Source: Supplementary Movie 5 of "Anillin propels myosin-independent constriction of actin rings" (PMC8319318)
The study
The authors mix purified actin filaments with human anillin-GFP, a non-motor protein that crosslinks actin, and use fluorescence microscopy and optical tweezers to test what anillin does to filaments, bundles and rings.

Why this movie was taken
It belongs to the experiments combining anillin with actin disassembly. There are no cells. Two kinds of filament are mixed, neither fixed to the glass: filaments stabilised with phalloidin, and non-stabilised filaments. The solution contains 12 nM anillin-GFP, methylcellulose to keep filaments near the coverslip, and 80–200 nM latrunculin A to promote disassembly of the non-stabilised filaments. Imaging is by TIRF. The text describes Atto647 on the stabilised filaments and rhodamine on the non-stabilised ones, but the methods also describe another labelling, and no colour key is given for this movie, so which colour is which filament, or anillin, is uncertain. Single panel, 61 frames; the clock runs from 00:00 to 30:00, probably min:s, or about 30 s per frame. Scale bar 4 µm.

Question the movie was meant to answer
When the two kinds of filament are crosslinked by anillin in the presence of latrunculin A, what happens over time to their lengths and to their positions relative to each other?

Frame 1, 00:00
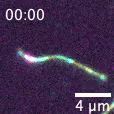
This is a minimal actin network without cells or motors: anillin holds together a phalloidin-stabilised filament and one free to depolymerise. Anillin binds filament overlaps more strongly than single filaments, and in mixtures of actin and microtubules it slides an actin filament until the overlap is as long as possible (PMC12402178). Latrunculin A sequesters actin monomers, so the unprotected filament should lose subunits from its ends while phalloidin protects its partner. The experiment asks whether anillin simply lets go as an end retreats, or stays in the shrinking overlap and pulls the filaments along each other, converting disassembly into movement without myosin or ATP-driven stepping.

At the start, the filaments are already bundled into one gently curved structure about 10 µm long, whose bend fits flexible actin not fixed to the glass. One label marks a short stretch, about 1.4 µm, near one end; this is probably a short filament crosslinked to a longer one, which overhangs it by about 0.9 µm at that end. The other two labels run along the whole bundle, one in strong patches, the other more evenly but about 1.5-fold brighter along the short segment. Anillin enriched where two filaments overlap would look like the second, but one frame cannot settle the labels or show shortening or sliding.

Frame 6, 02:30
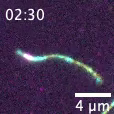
Anillin keeps the long filament in register over these two and a half minutes: the bundle stays about 10 µm long, its mid-bundle patches keep their spacing, and the overhang beyond the short segment stays about 0.9-1.0 µm. Either subunits are leaving too slowly for a few hundred nanometres of loss to show, or the end has not yet started to shorten.

The short segment is the exception. Its outer boundary stays put, but its inner boundary draws back by about 0.2 µm, and its signal drops by roughly a sixth. It may have lost subunits or a small second filament at the inner end, or bleached and tilted slightly; a slide of the whole segment should have moved both boundaries.

The bundle's far half bends freely, as expected for thermally moving actin. At the far tip, one label disappears at 01:00, appears just off the bundle axis at 01:30 and is back at the tip by 02:00. This is probably a loosely held tip swinging in and out of the evanescent field, though a new particle binding is possible. The firm hold along the rest of the bundle suggests that many anillins share the load there.

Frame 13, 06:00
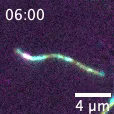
Anillin still holds the long filament in register: the bundle stays about 10 µm long, and the overhang beyond the short segment remains about 0.8-0.9 µm. The short segment is what has changed. Its inner boundary is now about 0.3 µm nearer the near end than at the start, while its outer boundary has not moved, so its length has gone from about 1.4 to 1.05-1.1 µm, with little change after about 04:00. The extra brightness of the second label along the segment retreats with it, which bleaching of the segment would not cause. A shortened end or the loss of a small second filament fits; a shift of one whole filament does not.

The labels now separate by behaviour. One keeps the same speckles along the bundle, as dye built into a filament would, so it probably marks the long partner. The other follows the short segment and otherwise fluctuates, as expected for anillin that exchanges and prefers overlaps.

The far end flexes between curved and nearly straight while the near half barely moves, perhaps held by the surface. The tip's partner label leaves the axis at 03:30 and clearly at 05:30, yet is back by 06:00. If the channels were recorded in turn, a swinging tip would look the same without any crosslink breaking.

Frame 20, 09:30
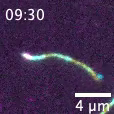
Disassembly is now visible. The partner's overhang beyond the short segment has almost gone, falling from 0.8-0.9 µm at 06:00 to about 0.15 µm, and most of the loss comes after 07:00, at about 0.3 µm/min. That is close to two subunits per second, plausible with latrunculin A limiting regrowth. Bare pointed ends lose only about 0.14 subunits per second in another assay (PMC6876572), so this may be a barbed end. A pull into the bundle would also shorten the overhang, but the mid-bundle speckles stay where they were, and the retreat continues from frame to frame. The anillin-like label retreats with the partner's end, so anillin leaves as its binding sites disappear.

The short segment keeps the length it had at 06:00, about 1.1 µm, and has moved inward by at most 0.1 µm, so it is probably the stabilised filament; its early shortening at the inner edge remains unexplained. The retreating end has nearly reached the segment's outer edge, so further loss should begin to consume the anillin-crosslinked overlap, where sliding could appear.

The far end shows no comparable loss. Its tip again sits off axis, with a faint connecting strand at 08:00, which fits a swinging tip recorded channel by channel, although a splayed filament remains possible.

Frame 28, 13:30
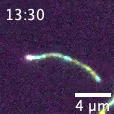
Anillin now appears to convert filament disassembly into sliding. As the partner's end reaches the short segment, its retreat slows to about 0.14 µm/min, and from about 10:00 to 12:00 the segment, probably the stabilised filament, moves inward by roughly 0.15-0.2 µm. Its outer edge then coincides with the partner's end, and both stop together. The inner edge also advances slightly while the segment's length changes little, and the far border of the bright neighbouring stretch and the mid-bundle patches stay put, which argues against whole-bundle drift. The segment also turns into line with the bundle, but straightening alone should not carry it inward.

The timing fits: with the overhang gone, further subunit loss would shorten the overlap unless the segment moved. Anillins are probably unbinding, rebinding or diffusing away from the retreating end, making inward steps more favourable than outward ones. The slowing itself may mean that crosslinks hold the end subunits back. The shift is still small, so chance thermal sliding remains possible.

The far tip is mostly off axis until 11:30 and swings to the other side at 13:00, but is back on the bundle by 13:30, with no lasting shortening there.

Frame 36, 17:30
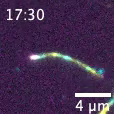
Anillin resumes moving the short segment inward after a pause, strengthening the case for disassembly-coupled sliding. From about 12:00 to 16:00 neither the segment nor the partner's end moves. The two then travel together, roughly 0.4-0.5 µm by 17:30, at about 0.3 µm/min, matching the speed of the free overhang's loss. Both edges of the segment advance without obvious shortening, and it covers more of the neighbouring stretch, whose far border stays put, as does the mid-bundle patch. With the first shift, it has gone about 0.7 µm with no lasting reversal, so chance thermal sliding is less likely.

The partner's end stays within about 0.1 µm of the segment's outer edge throughout, as expected if anillin keeps the segment on the retreating partner. Because that end stood still during the pause, the sliding stopped when subunit loss stopped; whether the crosslinked overlap itself slowed the loss cannot be seen.

A bright spot appears between the segment and the mid-bundle patch at 15:30 and persists. It brightens only in the anillin-like label, so it is probably an anillin cluster that has landed on the bundle rather than a captured filament. The far end still bends, its tip often off axis.

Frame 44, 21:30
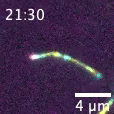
Anillin holds the short segment at its new position, and sliding pauses again for about four minutes. After a last shift of about 0.1 µm by 18:00, the segment stays put apart from brief jitter and does not slip back outward, so an advance of about 0.75 µm is retained. The bundle is now about 8.8 µm long, shorter by roughly the length lost at this one end. The partner's end also stands still, 0.1-0.15 µm inside the segment's outer edge, so subunit loss has paused as well rather than running ahead of the segment. Dense crosslinks in the overlap could be protecting the end, or the end may simply have entered a slow phase.

The bright spot gained at 15:30 creeps perhaps 0.2 µm inward, toward the fixed mid-bundle patch, as a cluster diffusing along actin could, but this is close to the resolution limit.

The far half flexes sharply between 19:00 and 19:30. Its tip signal, off one side of the axis at 17:30, appears off the other at 21:00 and is back by 21:30, favouring a swinging tip recorded channel by channel, although a loosely tethered piece remains possible.

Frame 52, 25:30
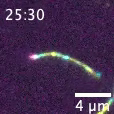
The partner loses subunits again, but this time anillin does not move the short segment with it. Between about 22:00 and 24:00 the partner's end retreats roughly 0.2-0.25 µm beneath the segment and then stops, leaving about 0.35-0.45 µm of the segment projecting beyond it; that projection still stands at 25:30. The segment itself does not move or change length, so the crosslinked overlap has really shrunk, and disassembly and sliding have come apart. Friction from many crosslinks, or adhesion of the segment to the surface, could hold it, or the remaining gain in overlap may be too small to move it within these minutes.

The anillin-like label still reaches the segment's outer edge, but it is weaker on the projecting part than it was there before the partner left. Its excess over the segment as a whole has also fallen well below the starting level. Anillin therefore seems to bind the segment alone, but less than it binds the overlap, as other work on actin bundles would predict (PMC12402178).

The bright spot drifts back outward by about 0.2 µm relative to the mid-bundle patches, so its earlier inward creep was probably wandering. The far end bends and straightens again without clear loss.

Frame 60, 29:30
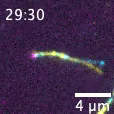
Anillin keeps the near half in register through 28:30, with neither sliding nor further disassembly: the short segment and the partner's end hold their positions, and the segment still projects about 0.4 µm beyond its partner. By 29:00 a second bright spot has appeared beside the mid-bundle patch, and it remains at 29:30. It brightens only in the anillin-like label, and the anillin-like patch near the far tip is still there at 29:00, dimming only at 29:30, so nothing has jumped inward from the tip. The new spot is probably an anillin cluster landing from solution.

The far half looks split into two strands that swap sides within 30 s, one carrying the partner's actin label and the other the anillin-like label. Splayed filaments should each carry anillin, so the simplest reading is one floppy tail recorded channel by channel as it swings. The tail seems to be moving more widely than before, perhaps because part of it has come off the surface.

At 29:30 the short segment's outer part fades and its labels no longer line up, while its inner edge stays where it was. That fits the near end lifting or swinging too, rather than another step of sliding.

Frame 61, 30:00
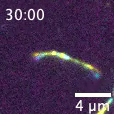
Anillin still keeps the bundle together at the end of the movie: the far half again looks like a single strand, with only the tip's partner label off axis, as a swinging tail recorded channel by channel would. The anillin-like patch near the far tip is bright again while the new spot beside the mid-bundle patch remains, so these are separate deposits, and the far patch had only dimmed for one frame, probably as the tail left the evanescent field.

At the near end, the short segment's label has dropped to less than half its brightness and lies off axis together with the partner's label, while the anillin-like label extends beyond them. The end has probably lifted from the surface or is swinging between channel exposures, although partial detachment is possible, so I would not count this as further sliding. The best evidence for disassembly-coupled sliding remains the loss of the overhang followed by the stepwise, roughly 0.75 µm inward advance up to 18:00, with the partner's end and the segment's edge moving together in the second step. The later retreat of the partner between 22:00 and 24:00 moved nothing, so the coupling is not strict.

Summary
Anillin crosslinks actin filaments while latrunculin A sequesters monomers, favouring subunit loss from unprotected ends. A crosslinker that can unbind, rebind or diffuse may hold a retreating end in the overlap and draw its partner along, without a motor. Through 06:00, anillin keeps a roughly 10 µm bundle in register; a short segment near one end, probably the stabilised filament, draws in its inner boundary by about 0.3 µm and then stays about 1 µm long. Between 07:00 and 09:30 the partner's 0.8–0.9 µm overhang is almost lost, at about 0.3 µm/min. The segment then moves inward in steps, about 0.15–0.2 µm from 10:00 to 12:00 and 0.5 µm from 16:00 to 18:00, while the mid-bundle patches stay in place. In the second step it moves together with the partner's end, and in the pauses both stand still. Between 22:00 and 24:00 the partner's end retreats another 0.2–0.25 µm, but the segment stays, so the overlap shrinks. The bundle is then about 8.8 µm long. Anillin clusters appear to land at 15:30 and 29:00. In the last minute both ends of the bundle swing or lift.

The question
The movie answers this largely, for one bundle. The presumed non-stabilised filament shortens from one end, seen by comparing 06:00 with 09:30, while the presumed stabilised segment keeps its length after about 04:00. Once the end reaches the segment, the segment slides about 0.75 µm inward and stays at the bundle's end, seen at 09:30, 13:30 and 17:30. This order, and the joint movement from 16:00 to 18:00, supports anillin-coupled sliding driven by disassembly. In a companion movie of the same experiment, a segment at the bundle's end likewise travels about 3 µm with the receding end of its partner over 30 min. The coupling is not strict, because the retreat from 22:00 to 24:00 moves nothing. Filament identities are inferred from how the labels behave: one keeps fixed speckles for most of the movie, while another fluctuates and follows the segment as anillin would. Filaments in the study's no-anillin movie cross without bundling over about 80 s, but disassembly without anillin is not shown, so methylcellulose crowding may still contribute. The 30:00 frame does not show further sliding.

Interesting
1. The segment advances in two bursts separated by a pause of about four minutes, and the partner's end pauses with it. Subunit loss therefore seems to set the pace, perhaps slowed by the crosslinks in the overlap. The joint pause is clear, its cause uncertain. Track both ends across many pairs while varying anillin and latrunculin, with a no-anillin control in methylcellulose.

2. Late in the movie the partner's end retreats beneath a segment that no longer moves, and the anillin-like label falls on the part left projecting. Friction, surface adhesion or too few remaining anillins could uncouple sliding from disassembly. The retreat is fairly clear, the reason is not. Count anillin in the overlap and test sliding on better passivated glass.

3. Clear retreat occurs at only one bundle end, at a speed of one to two subunits per second that is high for a bare pointed end (0.14 per second in PMC6876572). A barbed end there, or stabilised actin protecting the far end, could explain the asymmetry. The asymmetry is clear, its cause a guess. Mark polarity, or cap barbed ends, and compare retreat and sliding.

